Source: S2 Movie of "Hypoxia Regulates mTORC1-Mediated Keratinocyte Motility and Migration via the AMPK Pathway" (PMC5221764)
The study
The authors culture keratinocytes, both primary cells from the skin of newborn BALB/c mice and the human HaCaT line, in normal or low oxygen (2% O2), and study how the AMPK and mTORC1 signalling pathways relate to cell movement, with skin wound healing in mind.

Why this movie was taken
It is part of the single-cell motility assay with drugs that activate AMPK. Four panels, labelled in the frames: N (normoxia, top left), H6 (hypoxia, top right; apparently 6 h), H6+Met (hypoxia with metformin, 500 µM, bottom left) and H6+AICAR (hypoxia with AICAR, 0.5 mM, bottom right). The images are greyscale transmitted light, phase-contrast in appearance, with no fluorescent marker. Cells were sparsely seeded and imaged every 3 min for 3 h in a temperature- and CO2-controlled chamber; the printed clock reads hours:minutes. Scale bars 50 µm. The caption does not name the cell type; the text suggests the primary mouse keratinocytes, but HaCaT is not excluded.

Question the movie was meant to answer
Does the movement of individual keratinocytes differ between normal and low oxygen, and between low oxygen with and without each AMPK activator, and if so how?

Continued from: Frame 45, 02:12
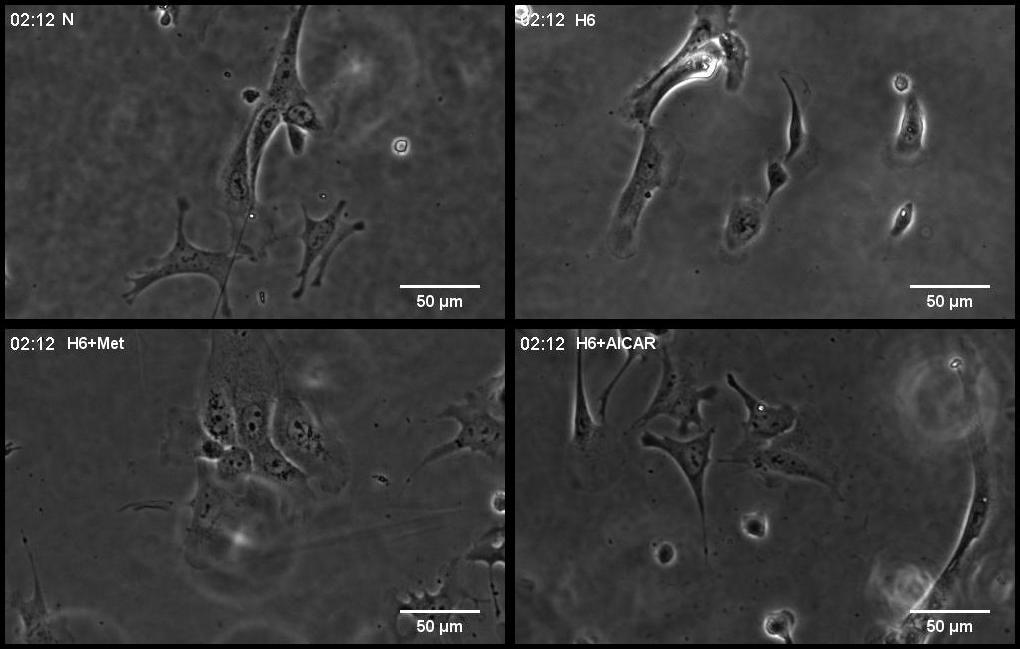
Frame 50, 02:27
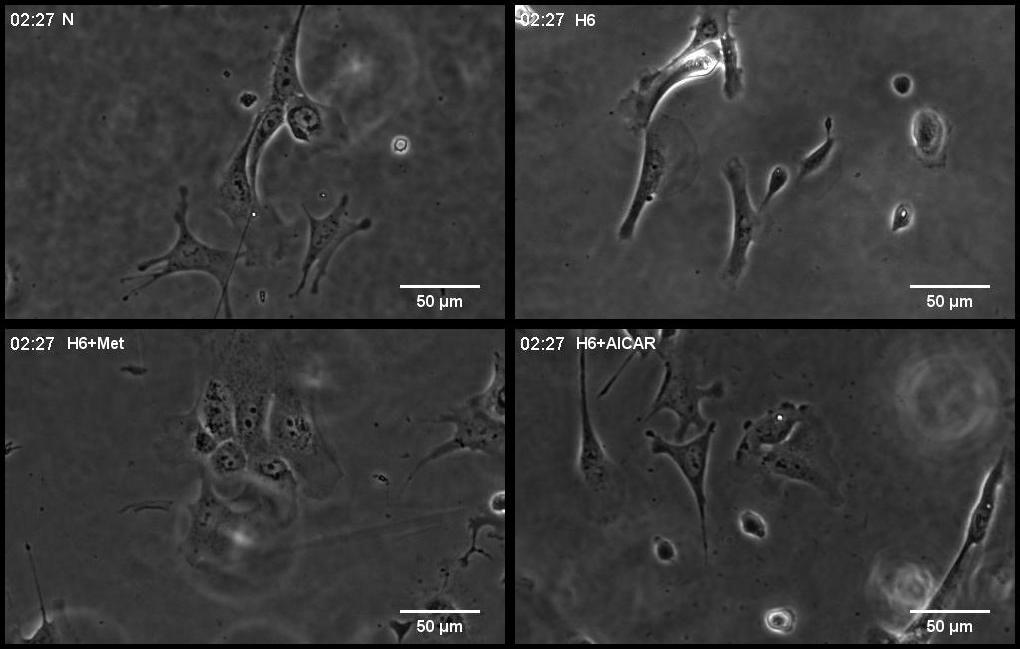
Under hypoxia alone, keratinocytes keep moving their active edges, and only some convert this into travel. The spindle cell glides convex side first about 20 µm away from the dark cell, behind a thin lamella, while its trailing arm shortens to a knobbed stalk after 02:21, probably as adhesions release. The former glider instead spreads a lamella at each end and stretches from a rounded body to roughly 75 µm. Two opposed fronts probably pull against each other, so it barely advances.

The stalked cell's partner widens its flank lamella as its former front narrows. The returning cell withdraws its end lamella, opens one on its side and rounds up by 02:27. The blebbing cell clumps near 02:18, then re-extends, further weakening apoptosis.

With AICAR, the cell crawling in from the edge covers about 25 µm (1.7 µm/min), close to the hypoxic movers: its broad lamella leads and a long, straight tail trails. Elsewhere the knobbed process retracts about 60 µm, fastest from 02:18 to 02:24, while its cell body stays put; this supports a failed far anchor. Another cell loses a process within 3 minutes, then ruffles. Normoxic and metformin-treated bodies barely move.

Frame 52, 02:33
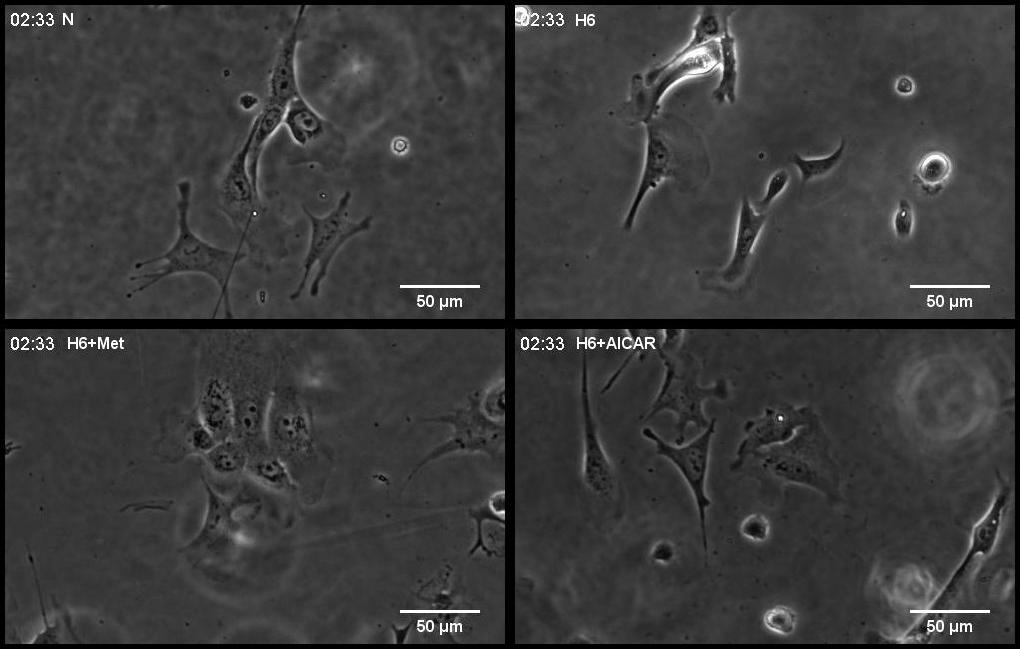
Under hypoxia alone, the former glider resolves the tug-of-war between its two fronts. One lamella collapses by 02:30 and that end retracts about 25 µm by 02:33, while the opposite end fans out a new lamella and the body begins to shift that way. Loss of adhesion at one end probably lets actomyosin draw it in as actin assembly concentrates at the other. A dark speck appears by the retracting tip and moves off, either a shed fragment or drifting debris.

The returning cell rounds up into a compact body yet covers about 20 µm toward its other small neighbour in 6 minutes, over 3 µm/min, with a small ruffling skirt in front. Weak adhesion combined with continued protrusion fits this better than mitotic rounding, in which a cell would be expected to stay put.

The spindle cell absorbs its knobbed stalk within 3 minutes and bows into a crescent, with little travel so far. The stalked cell's partner widens its flank lamella as its old end thins to a tail.

With AICAR, a long cell at the field edge pulls in one end by about 20 µm. With metformin, the triangular cell withdraws its spread edge to a concave outline; normoxic cells reshape in place.

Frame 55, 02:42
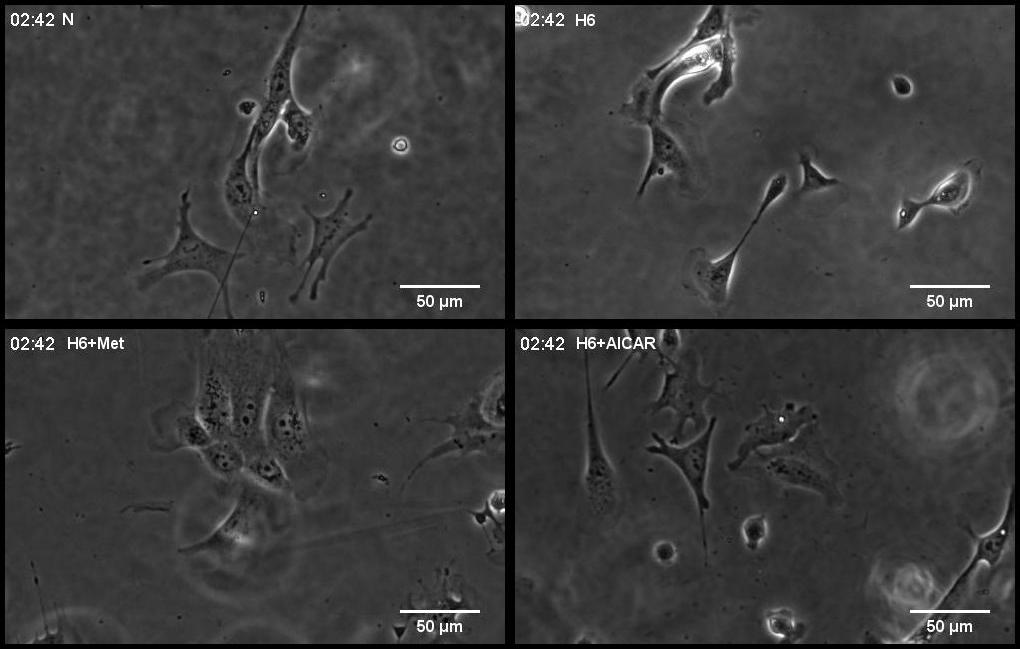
Under hypoxia alone, the former glider converts its single remaining front into real travel, though a contact still holds it from behind. Its nucleus moves about 30 µm in 9 minutes behind a fanning lamella, fastest by 02:36, so recoil from its released end probably added to actin-driven crawling. Its junction with the dark cell draws out into a strand roughly 25 µm long; the dark cell stays anchored and the strand has not broken, which suggests cell-cell adhesion under load.

The returning cell moves about 15 µm more, flattens and elongates, opening a lamella on one side and bridging to its small neighbour by 02:42, so its rounding was a temporary loss of spreading. The stalked cell's partner reels in its tail by about 20 µm while its flank lamella shrinks, with little body travel. The spindle cell becomes three-cornered and shifts under 10 µm.

With metformin, the triangular cell starts to crawl along the cluster, mostly after 02:39, its nucleus shifting about 10 µm; the tip of its pointed arm stays fixed behind it, so the arm is a trailing tail and not a new protrusion. Normoxic and AICAR-treated cells mainly remodel their edges.

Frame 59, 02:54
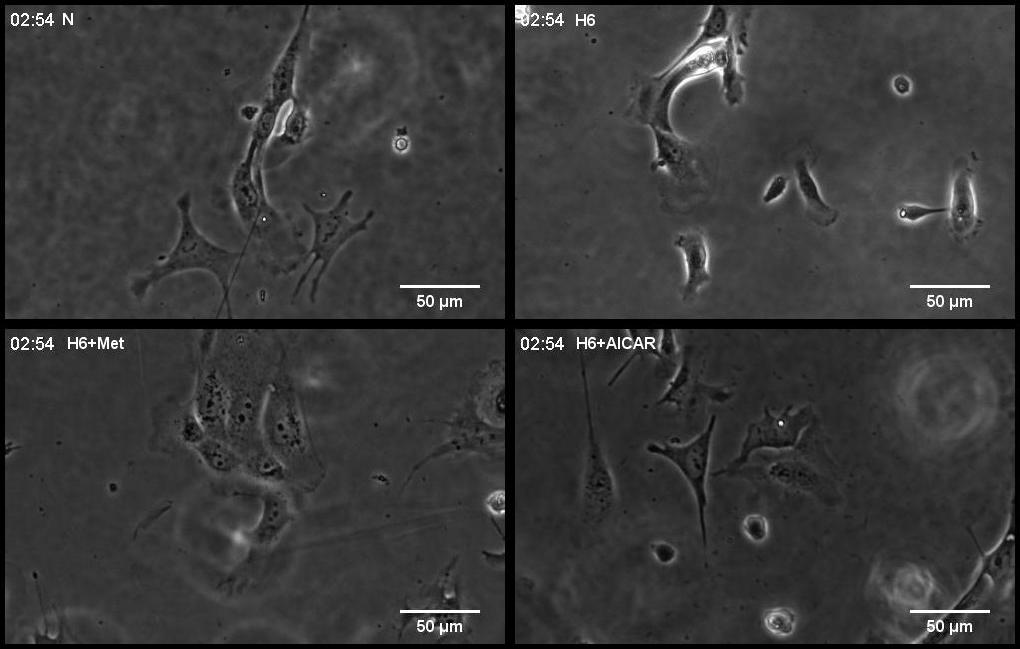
Under hypoxia alone, the strand joining the former glider to the dark cell snaps between 02:45 and 02:48, yet freedom does not speed the glider up. Its fan-shaped lamella collapses in the same 3 minutes, and it becomes a ruffle-ended spindle whose body shifts only about 15 µm by 02:54. The pull may have helped hold it polarised, front against rear, but when its earlier link failed at 01:24 it opened a lamella instead, so coincidence is possible. The dark cell stays put and draws in its stub, as expected of contractile recoil.

The returning cell turns its long axis crosswise to its neighbour, whose link stretches into a thin bridge without breaking. The stalked cell's partner loses its tail by 02:45 and spreads a broad lamella, while the spindle cell elongates; neither travels far.

With metformin, the triangular cell now out-travels them: its nucleus moves about 25 µm along the cluster (about 2 µm/min, fastest before 02:48), its rear tail thins to a thread and is gone by 02:48, and a new lamella spreads ahead. Metformin has therefore not abolished crawling. With AICAR, one upper cell retracts and narrows; normoxic bodies barely move.

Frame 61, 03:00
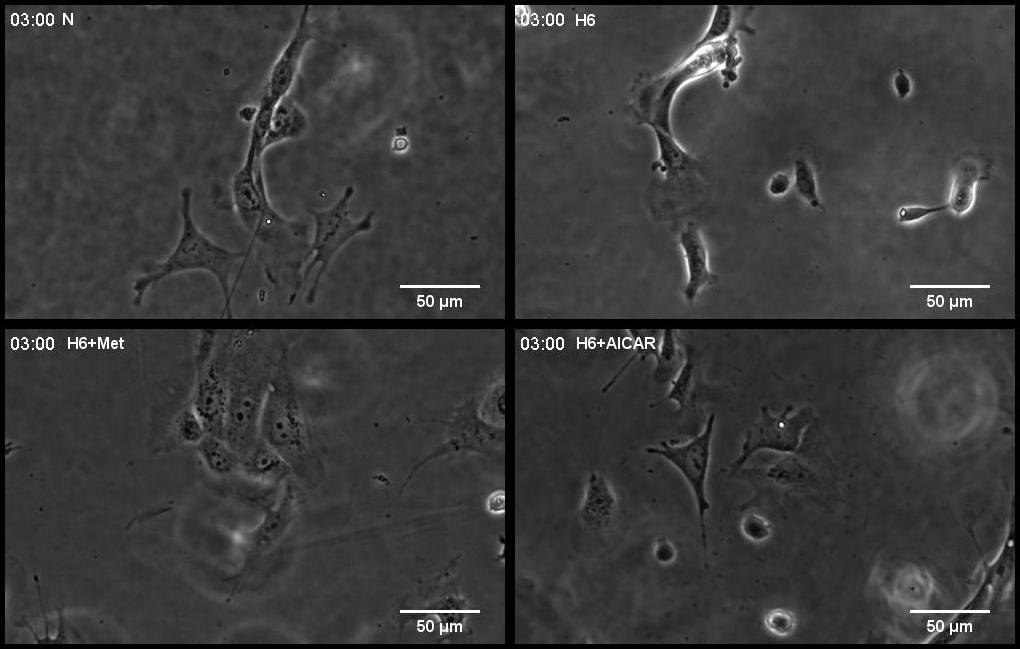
With AICAR, the cell that crawled in from the field edge abruptly loses its tail. The roughly 60 µm tail is intact at 02:57 and gone by 03:00, leaving a compact oval body shifted about 10 µm further forward. Adhesion failure at the tip probably let actomyosin reel the tail in, the same rear release that ends a step of crawling: since 01:27 this cell has covered about 90 µm, near 1 µm/min. The original tapered cell has kept its tail and barely moved.

Under hypoxia alone, the stalked cell's partner advances its round lamella several micrometres but stays joined to the group. The blebbing cell's process collapses into round knobs again, supporting recurrent blebbing. The returning cell shortens and opens a ruffle at one end, its bridge unbroken. With metformin, the triangular cell elongates against the cluster. In normoxia, a small group cell closes the gap to its neighbour, shifting about 10 µm.

Over three hours, hypoxia alone showed the most cells in sustained travel, in bursts near 2 µm/min with frequent turns. Most drug-treated and normoxic cells moved less, but one cell under each drug covered nearly 90 µm. That is compatible with AMPK activation damping hypoxic motility, as in vascular smooth muscle cells (PMC4317497), but one small field per condition prevents proof.

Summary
These keratinocytes move by pushing out actin-driven lamellae, gripping the substrate and contracting their rear. Edge remodelling ran throughout in every condition; what differed was how often it became travel.

Under hypoxia alone, the glider left a neighbour by 00:24, stayed tied to another cell's process until 01:21-01:24, broke its last strand at 02:45-02:48, and ended about 135 µm from its start. The small spindle cell ended about 125 µm away, often gliding crosswise, and the cell that left and returned ended about 95 µm away. Bursts reached 2-3 µm/min, with frequent turns, often at contacts. Cells held in the group moved less (about 30-60 µm).

Normoxic bodies mostly held position, but one group cell slid about 45 µm, chiefly in the first 40 minutes. With metformin, the triangular cell crept, jumped at 01:30-01:33 and crawled along the cluster after 02:39, ending almost 90 µm away, and the clustered cells shifted 20-45 µm. With AICAR, one cell entered at the field edge after 01:15 and crawled about 90 µm behind a broad lamella before losing its tail at 03:00; the tapered cell barely moved.

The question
The movie answers this partly. Averaged over 15-minute steps, the three hypoxic movers travelled at about 1.0-1.2 µm/min and hypoxic group cells at about 0.4, against roughly 0.2-0.5 for normoxic cells, 0.2-0.5 with metformin and 0.1-0.5 with AICAR, except the AICAR crawler at about 1.0. Hypoxia alone therefore had the most sustained travel, and the drugs seem to reduce it, but the ranges overlap and neither drug abolished crawling. This fits AMPK activation opposing motility, as it does in vascular smooth muscle cells, where it acts through Pdlim5 and Rac1 (PMC4317497), but cannot show it: there is one field per condition, few cells, unequal crowding that may itself hold cells still, no drug-only normoxic control and no AMPK readout.

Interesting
1. Pulling contacts may maintain polarity. When the glider's strand snapped (02:45-02:48), its lamella collapsed. Load could strengthen front-rear organisation, but after its earlier release (01:21-01:24) the same cell opened a lamella, so confidence is low. Laser-cut similar strands, image Rac activity and E-cadherin, and compare with uncut cells.

2. One hypoxic cell on the elongated cell's back blebbed repeatedly (00:57, 01:27, 03:00), flattening between episodes. Recurrence is fairly clear, although overlap blurs its outline. It could reflect cycles of high cortical contractility or slow, failing death. Image annexin V and a caspase reporter, inhibit ROCK or myosin II, and count blebbing cells in all conditions.

3. The spindle cell repeatedly used its long flank as its front (01:12, 01:39, 02:12). It may resemble fish-keratocyte gliding, a shape that in those cells depends on intermediate adhesion strength (PMC3086868). The shape is clear, the mechanism guessed. Image actin and myosin II, and test whether AMPK activation, altered adhesion or Arp2/3 inhibition removes this mode.

